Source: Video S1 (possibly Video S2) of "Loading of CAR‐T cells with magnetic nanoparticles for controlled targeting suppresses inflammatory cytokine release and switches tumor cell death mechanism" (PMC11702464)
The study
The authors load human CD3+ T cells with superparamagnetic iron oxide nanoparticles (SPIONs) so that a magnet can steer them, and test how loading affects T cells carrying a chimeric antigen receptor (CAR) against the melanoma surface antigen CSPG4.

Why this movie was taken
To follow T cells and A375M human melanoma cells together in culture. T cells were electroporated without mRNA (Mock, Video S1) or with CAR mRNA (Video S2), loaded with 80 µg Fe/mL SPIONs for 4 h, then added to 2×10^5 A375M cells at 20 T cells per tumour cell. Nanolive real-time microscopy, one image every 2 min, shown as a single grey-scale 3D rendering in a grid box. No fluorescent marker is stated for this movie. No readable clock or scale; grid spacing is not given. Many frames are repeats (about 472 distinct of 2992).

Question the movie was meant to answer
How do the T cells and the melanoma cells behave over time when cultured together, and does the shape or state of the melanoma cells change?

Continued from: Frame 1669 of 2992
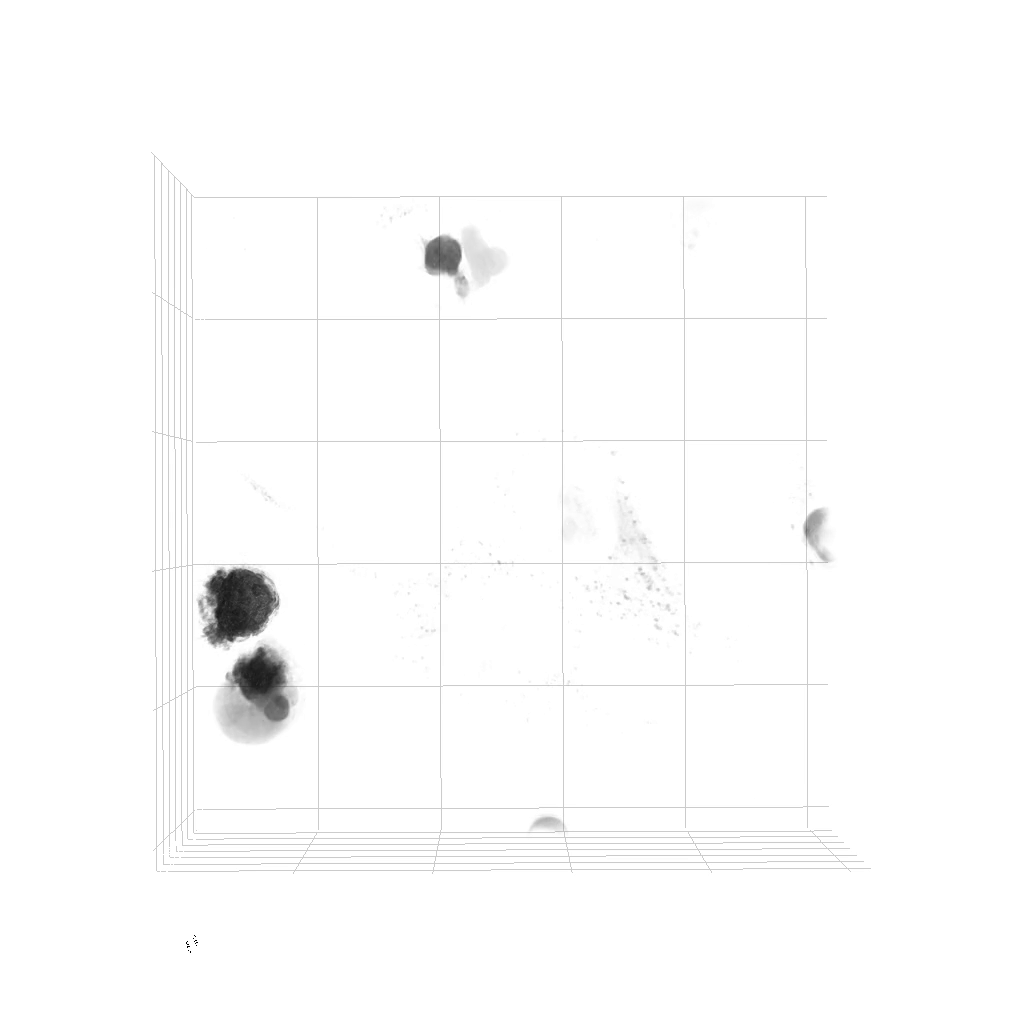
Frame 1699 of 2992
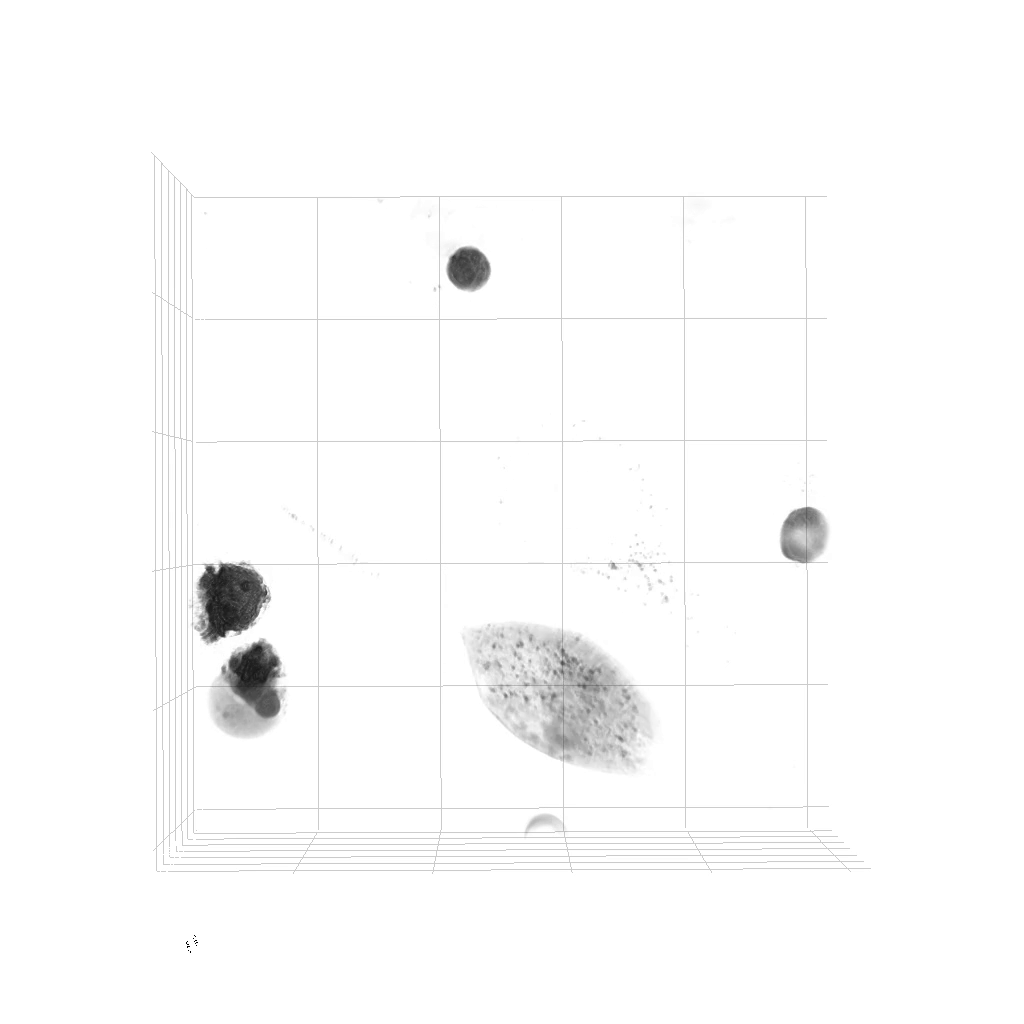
A flat melanoma cell, previously too thin to show, is pulling its cytoplasm inward and thickening, probably rounding up for mitosis. Over roughly 5 minutes, if repeats are even, its scattered granules formed an arc around a clear area, possibly over the nucleus. One edge thickened first, then the body filled in as a smooth, lens-shaped cell with pointed ends, and has now become narrower and denser. Cortical actomyosin contraction and loosening adhesions would explain this. The smooth outline without blebs and the earlier divisions favour mitosis, but with no chromosome plate visible, stress-induced contraction or early apoptosis remains possible. No T cell visibly touches it.

The neighbouring melanoma cell keeps its granules, but its pale wedge faded almost at once, so the extension I reported was transient.

The distant T cell showed a uropod-like tail, then two pale bodies overlapped there, and now one dense sphere remains: either tail retraction or exchange of cells. The injured pair shows no recovery.

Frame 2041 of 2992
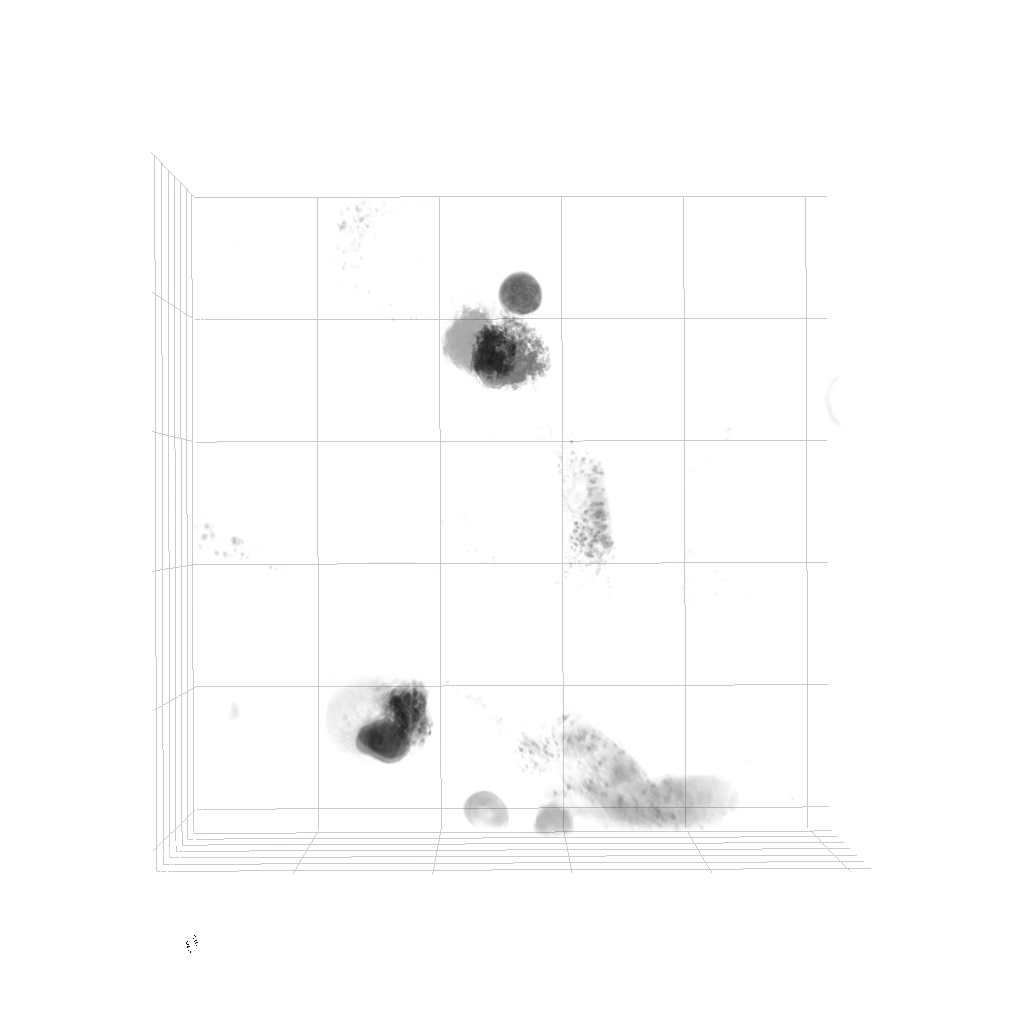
The lens-shaped melanoma cell completed mitosis, and a T cell stayed against it through most of the process without visibly harming it. If repeats are even, it was a sphere with a forming plate within about 15 minutes, held metaphase until anaphase at about 53 minutes, and had two daughters with dense chromosome bands about 2 minutes later. Rounding probably makes room for the spindle. One daughter later paled and spread first; now both probably form the pale, granular sheet, as adhesions return and the cortex relaxes.

A tailed, probably T, cell crawled off the neighbouring melanoma cell at about 35 minutes, rounded up against the metaphase cell, sat between the separating daughters, then moved around one and onto the other. If this is one cell, it kept contact or stayed close for about an hour. The daughter it last touched spread first. No blebbing or collapse followed, so prolonged contact with one T cell was not lethal here. Mock versus CAR remains open.

The injured pair separated late, after a lobed, probably T, cell came alongside. The bubbled cell turned and shifted, its bubble now fainter, perhaps from dilution or leakage. Its ragged partner probably drifted to the distant round T cell, so that contact follows injury. The neighbouring flat cell's granules have gathered into a thicker strip around clear, possibly vacuolar spaces, suggesting local contraction.

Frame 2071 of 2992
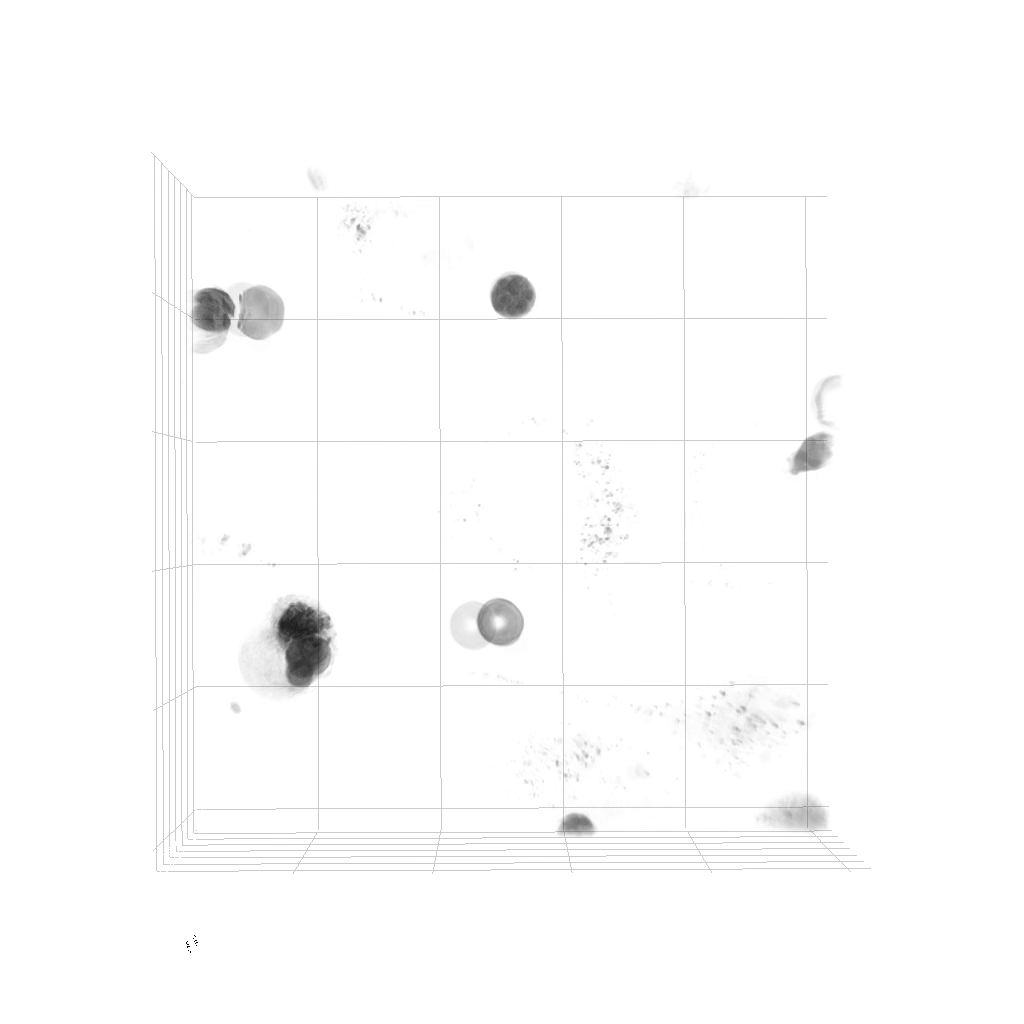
Both new melanoma daughters have probably completed most of their re-spreading. In roughly 10 minutes, if repeats are even, their thick pale sheet thinned into two separate granule patches, as expected when returning adhesions flatten the cytoplasm and leave only organelles visible. The neighbouring flat cell's thick strip also loosened into scattered granules, so its contraction was reversible; neither change involved blebbing.

The ragged dying cell left the distant round T cell and then the field, while that T cell stayed put. This loosely attached pair formed no lasting synapse. The cell's brief appearance as two half-dense bodies probably reflects blended time points, not fragmentation; the overlapping pale bodies I described there earlier may have the same explanation.

The bubbled cell rotated, keeping its bubble beside dense lobes, so rupture remains unsupported. One round, tailless cell, probably a T cell, moved away from the daughters, more likely by drift than crawling. Mock versus CAR remains open.

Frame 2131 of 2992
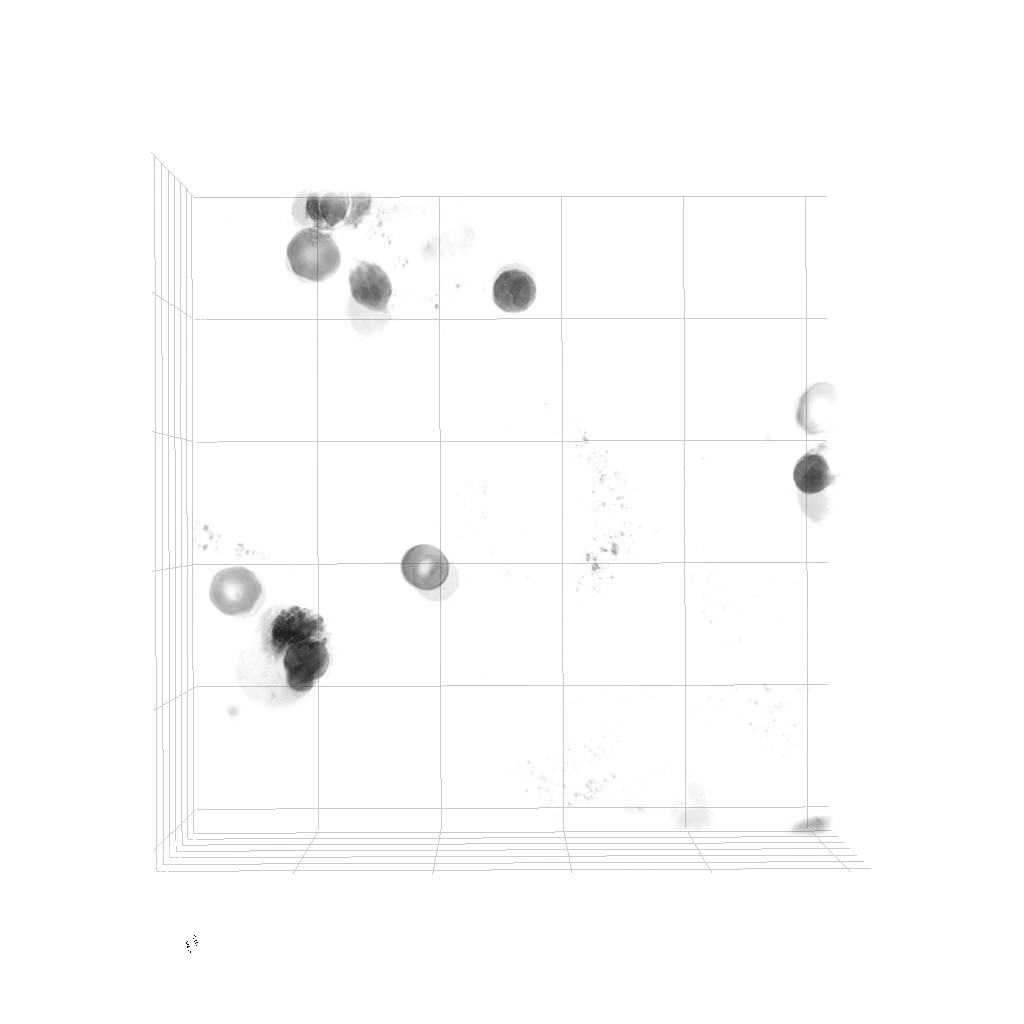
A group of small cells reached a flat melanoma cell as its margin briefly thickened, but no injury followed. Within roughly 10 minutes, if repeats are even, the group moved in from nearby. Some of its members look like flattened or cleft discs, as red blood cells would edge-on, so not all are T cells. The melanoma cell then showed a tapering, granule-lined wedge, which faded within another few minutes while its granules and pale cytoplasm persisted. A short-lived protrusion or ruffled edge, driven by actin, would fit. The wedge first appeared as the group arrived, but one coincidence cannot show that contact caused it. The group's shared movement suggests loosely adherent cells carried by drift; a lobed cell now lies where the wedge was.

The two daughters' granules became sparser, consistent with further flattening, and an elongated T cell passed close by without lingering. Another T cell, with a uropod-like tail, briefly neighboured the pale-centred round cell. The bubbled cell shows no recovery or clear rupture, so Mock versus CAR remains open.

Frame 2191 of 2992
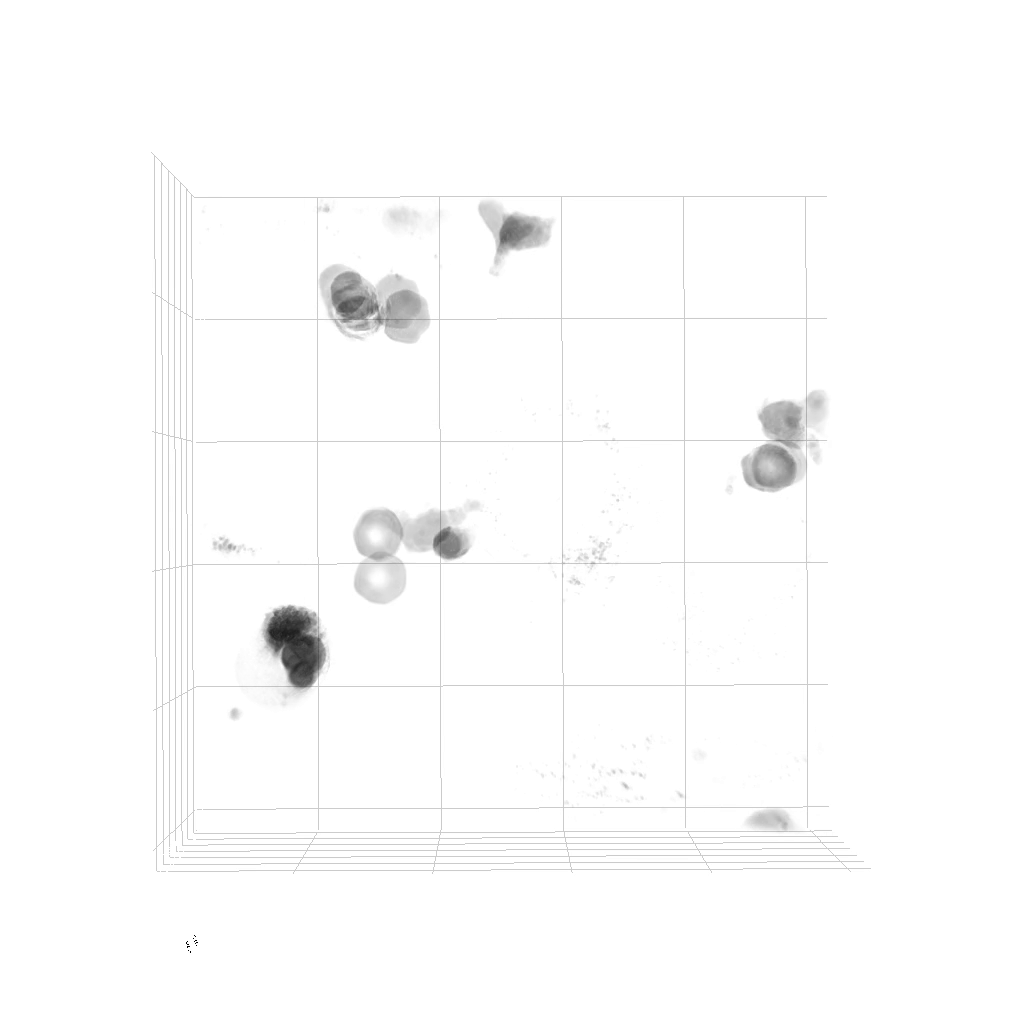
A motile cell, probably a T cell, crawled across a flat melanoma cell and left again without visibly injuring it. If repeats are even, a tailed cell entered on one side about 3 minutes in and rounded up. Elongated and beaded bodies then crossed the granule patch, and a lobed body, now a compact cell, lies beyond it. If this is one cell, it covered several diameters in about 15 minutes, typical of amoeboid T cells that push actin lobes forward and pull the uropod in. The melanoma granules stayed in place without rounding or blebbing, so this looks like scanning rather than a killing synapse. Paler copies beside it may be blended time points.

Round, tailless cells also moved, one out of view and another away from the bubbled cell, more likely by drift. A branched, tailed T cell changed shape repeatedly near the other flat melanoma cell, while a small cluster stayed together. The bubbled cell is unchanged, with its bubble still unbroken. Loaded T cells therefore probably remain motile, but Mock versus CAR is still open.

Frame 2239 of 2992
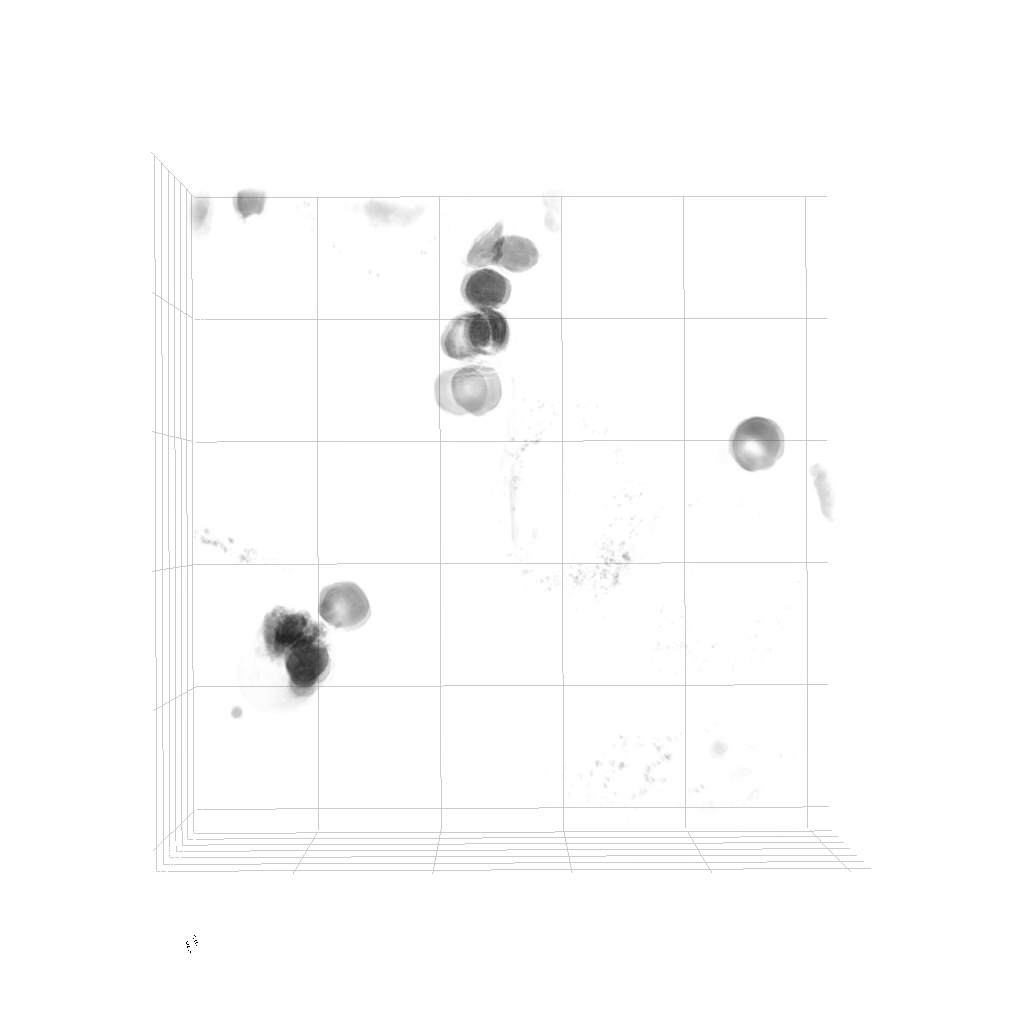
A T cell probably turned back and crawled over the same flat melanoma cell again without harming it. If repeats are even, the compact cell that had just crossed stayed a dense sphere for about 5 minutes. It then put out pale lobes toward the granule-marked cytoplasm, became a thin, branched and then curved body over it, and finally appeared as a tailed cell beside the small-cell cluster, all within about another 8 minutes. This fits amoeboid scanning driven by actin protrusions, with a pause between two runs; two cells, or one blended across time points, could look similar. The melanoma granules still outline a broad, thin cell, with no rounding or blebbing, and the two flat daughters nearby were not involved.

More of the round, tailless cells now look like contaminating red blood cells. One with a pale centre appeared to turn edge-on, showing a narrow, pinched profile like a biconcave disc, then looked round again. Such cells drift passively and can stack, which would explain the cleft bodies in the cluster, so their contacts say little about T cell attack.

A round cell also passed around the dying, bubbled cell, which shows no recovery. Mock versus CAR remains open.

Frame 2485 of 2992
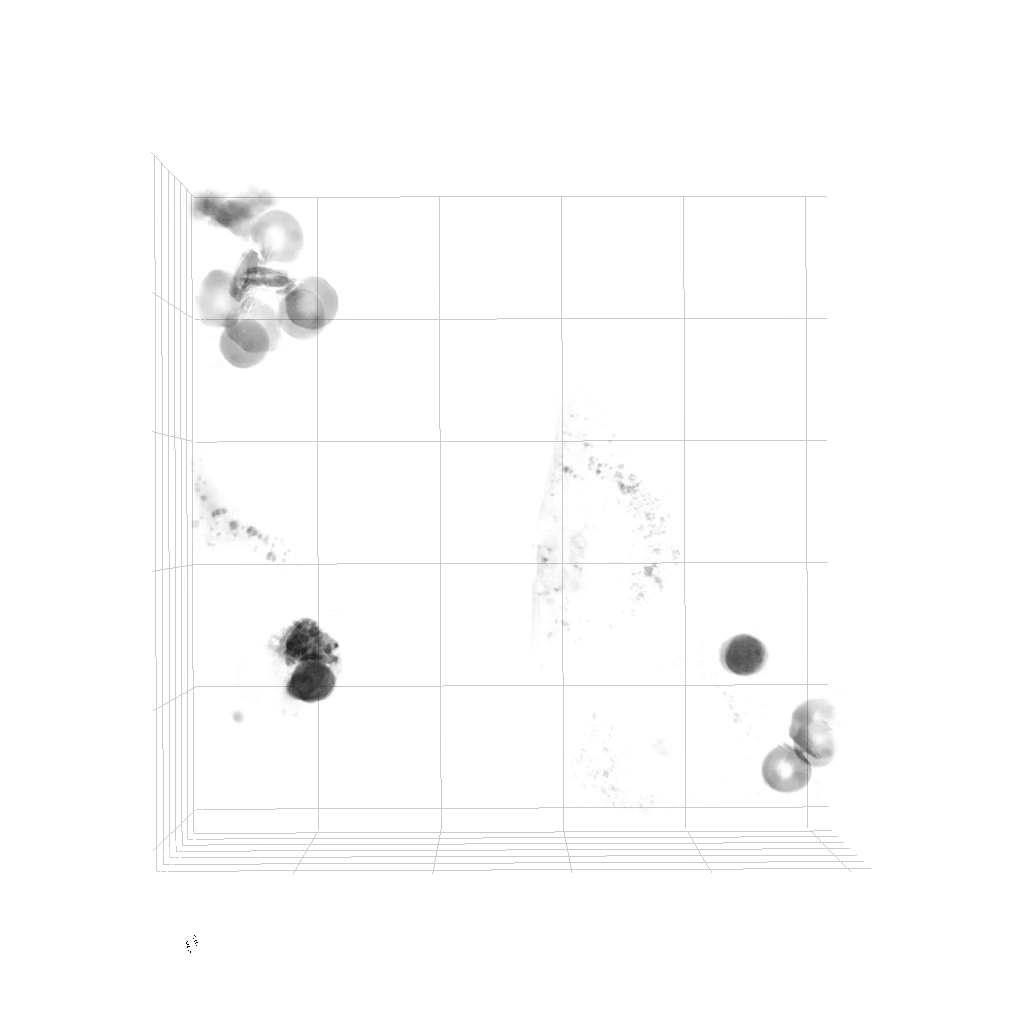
The flat melanoma cell probably rearranged its cytoplasm while staying spread and alive. Over roughly 80 minutes, if repeats are even, its granules formed an arc around a clear area, and one margin thickened into a long, straight, pale edge. Organelles crowded around a thin nucleus and tension along that margin would explain this. The pale bodies inside the clear area may be nucleoli or a fold of cytoplasm. Lobed, probably T, cells crossed its border at least twice and moved on, and no rounding or blebbing followed.

Beside the dying cell, a pale-centred cell became a smaller, dense sphere within a few minutes and later left. A red blood cell changing from disc to sphere would fit, though another cell may have replaced it between time points. A lobed, probably T, cell also passed there; the dying cell turned at that moment, and its bubble has been almost invisible since, through leakage, collapse or the new orientation. Its dense lobes persist. A linked group of round, pale-centred cells and a narrow, edge-on one has just entered the field, doubled by blended time points.

A large, smooth, dense cell appeared at the edge of view, then looked elongated and irregular; mitotic rounding or a detached cell are both possible. No killing is evident, so Mock versus CAR remains open.

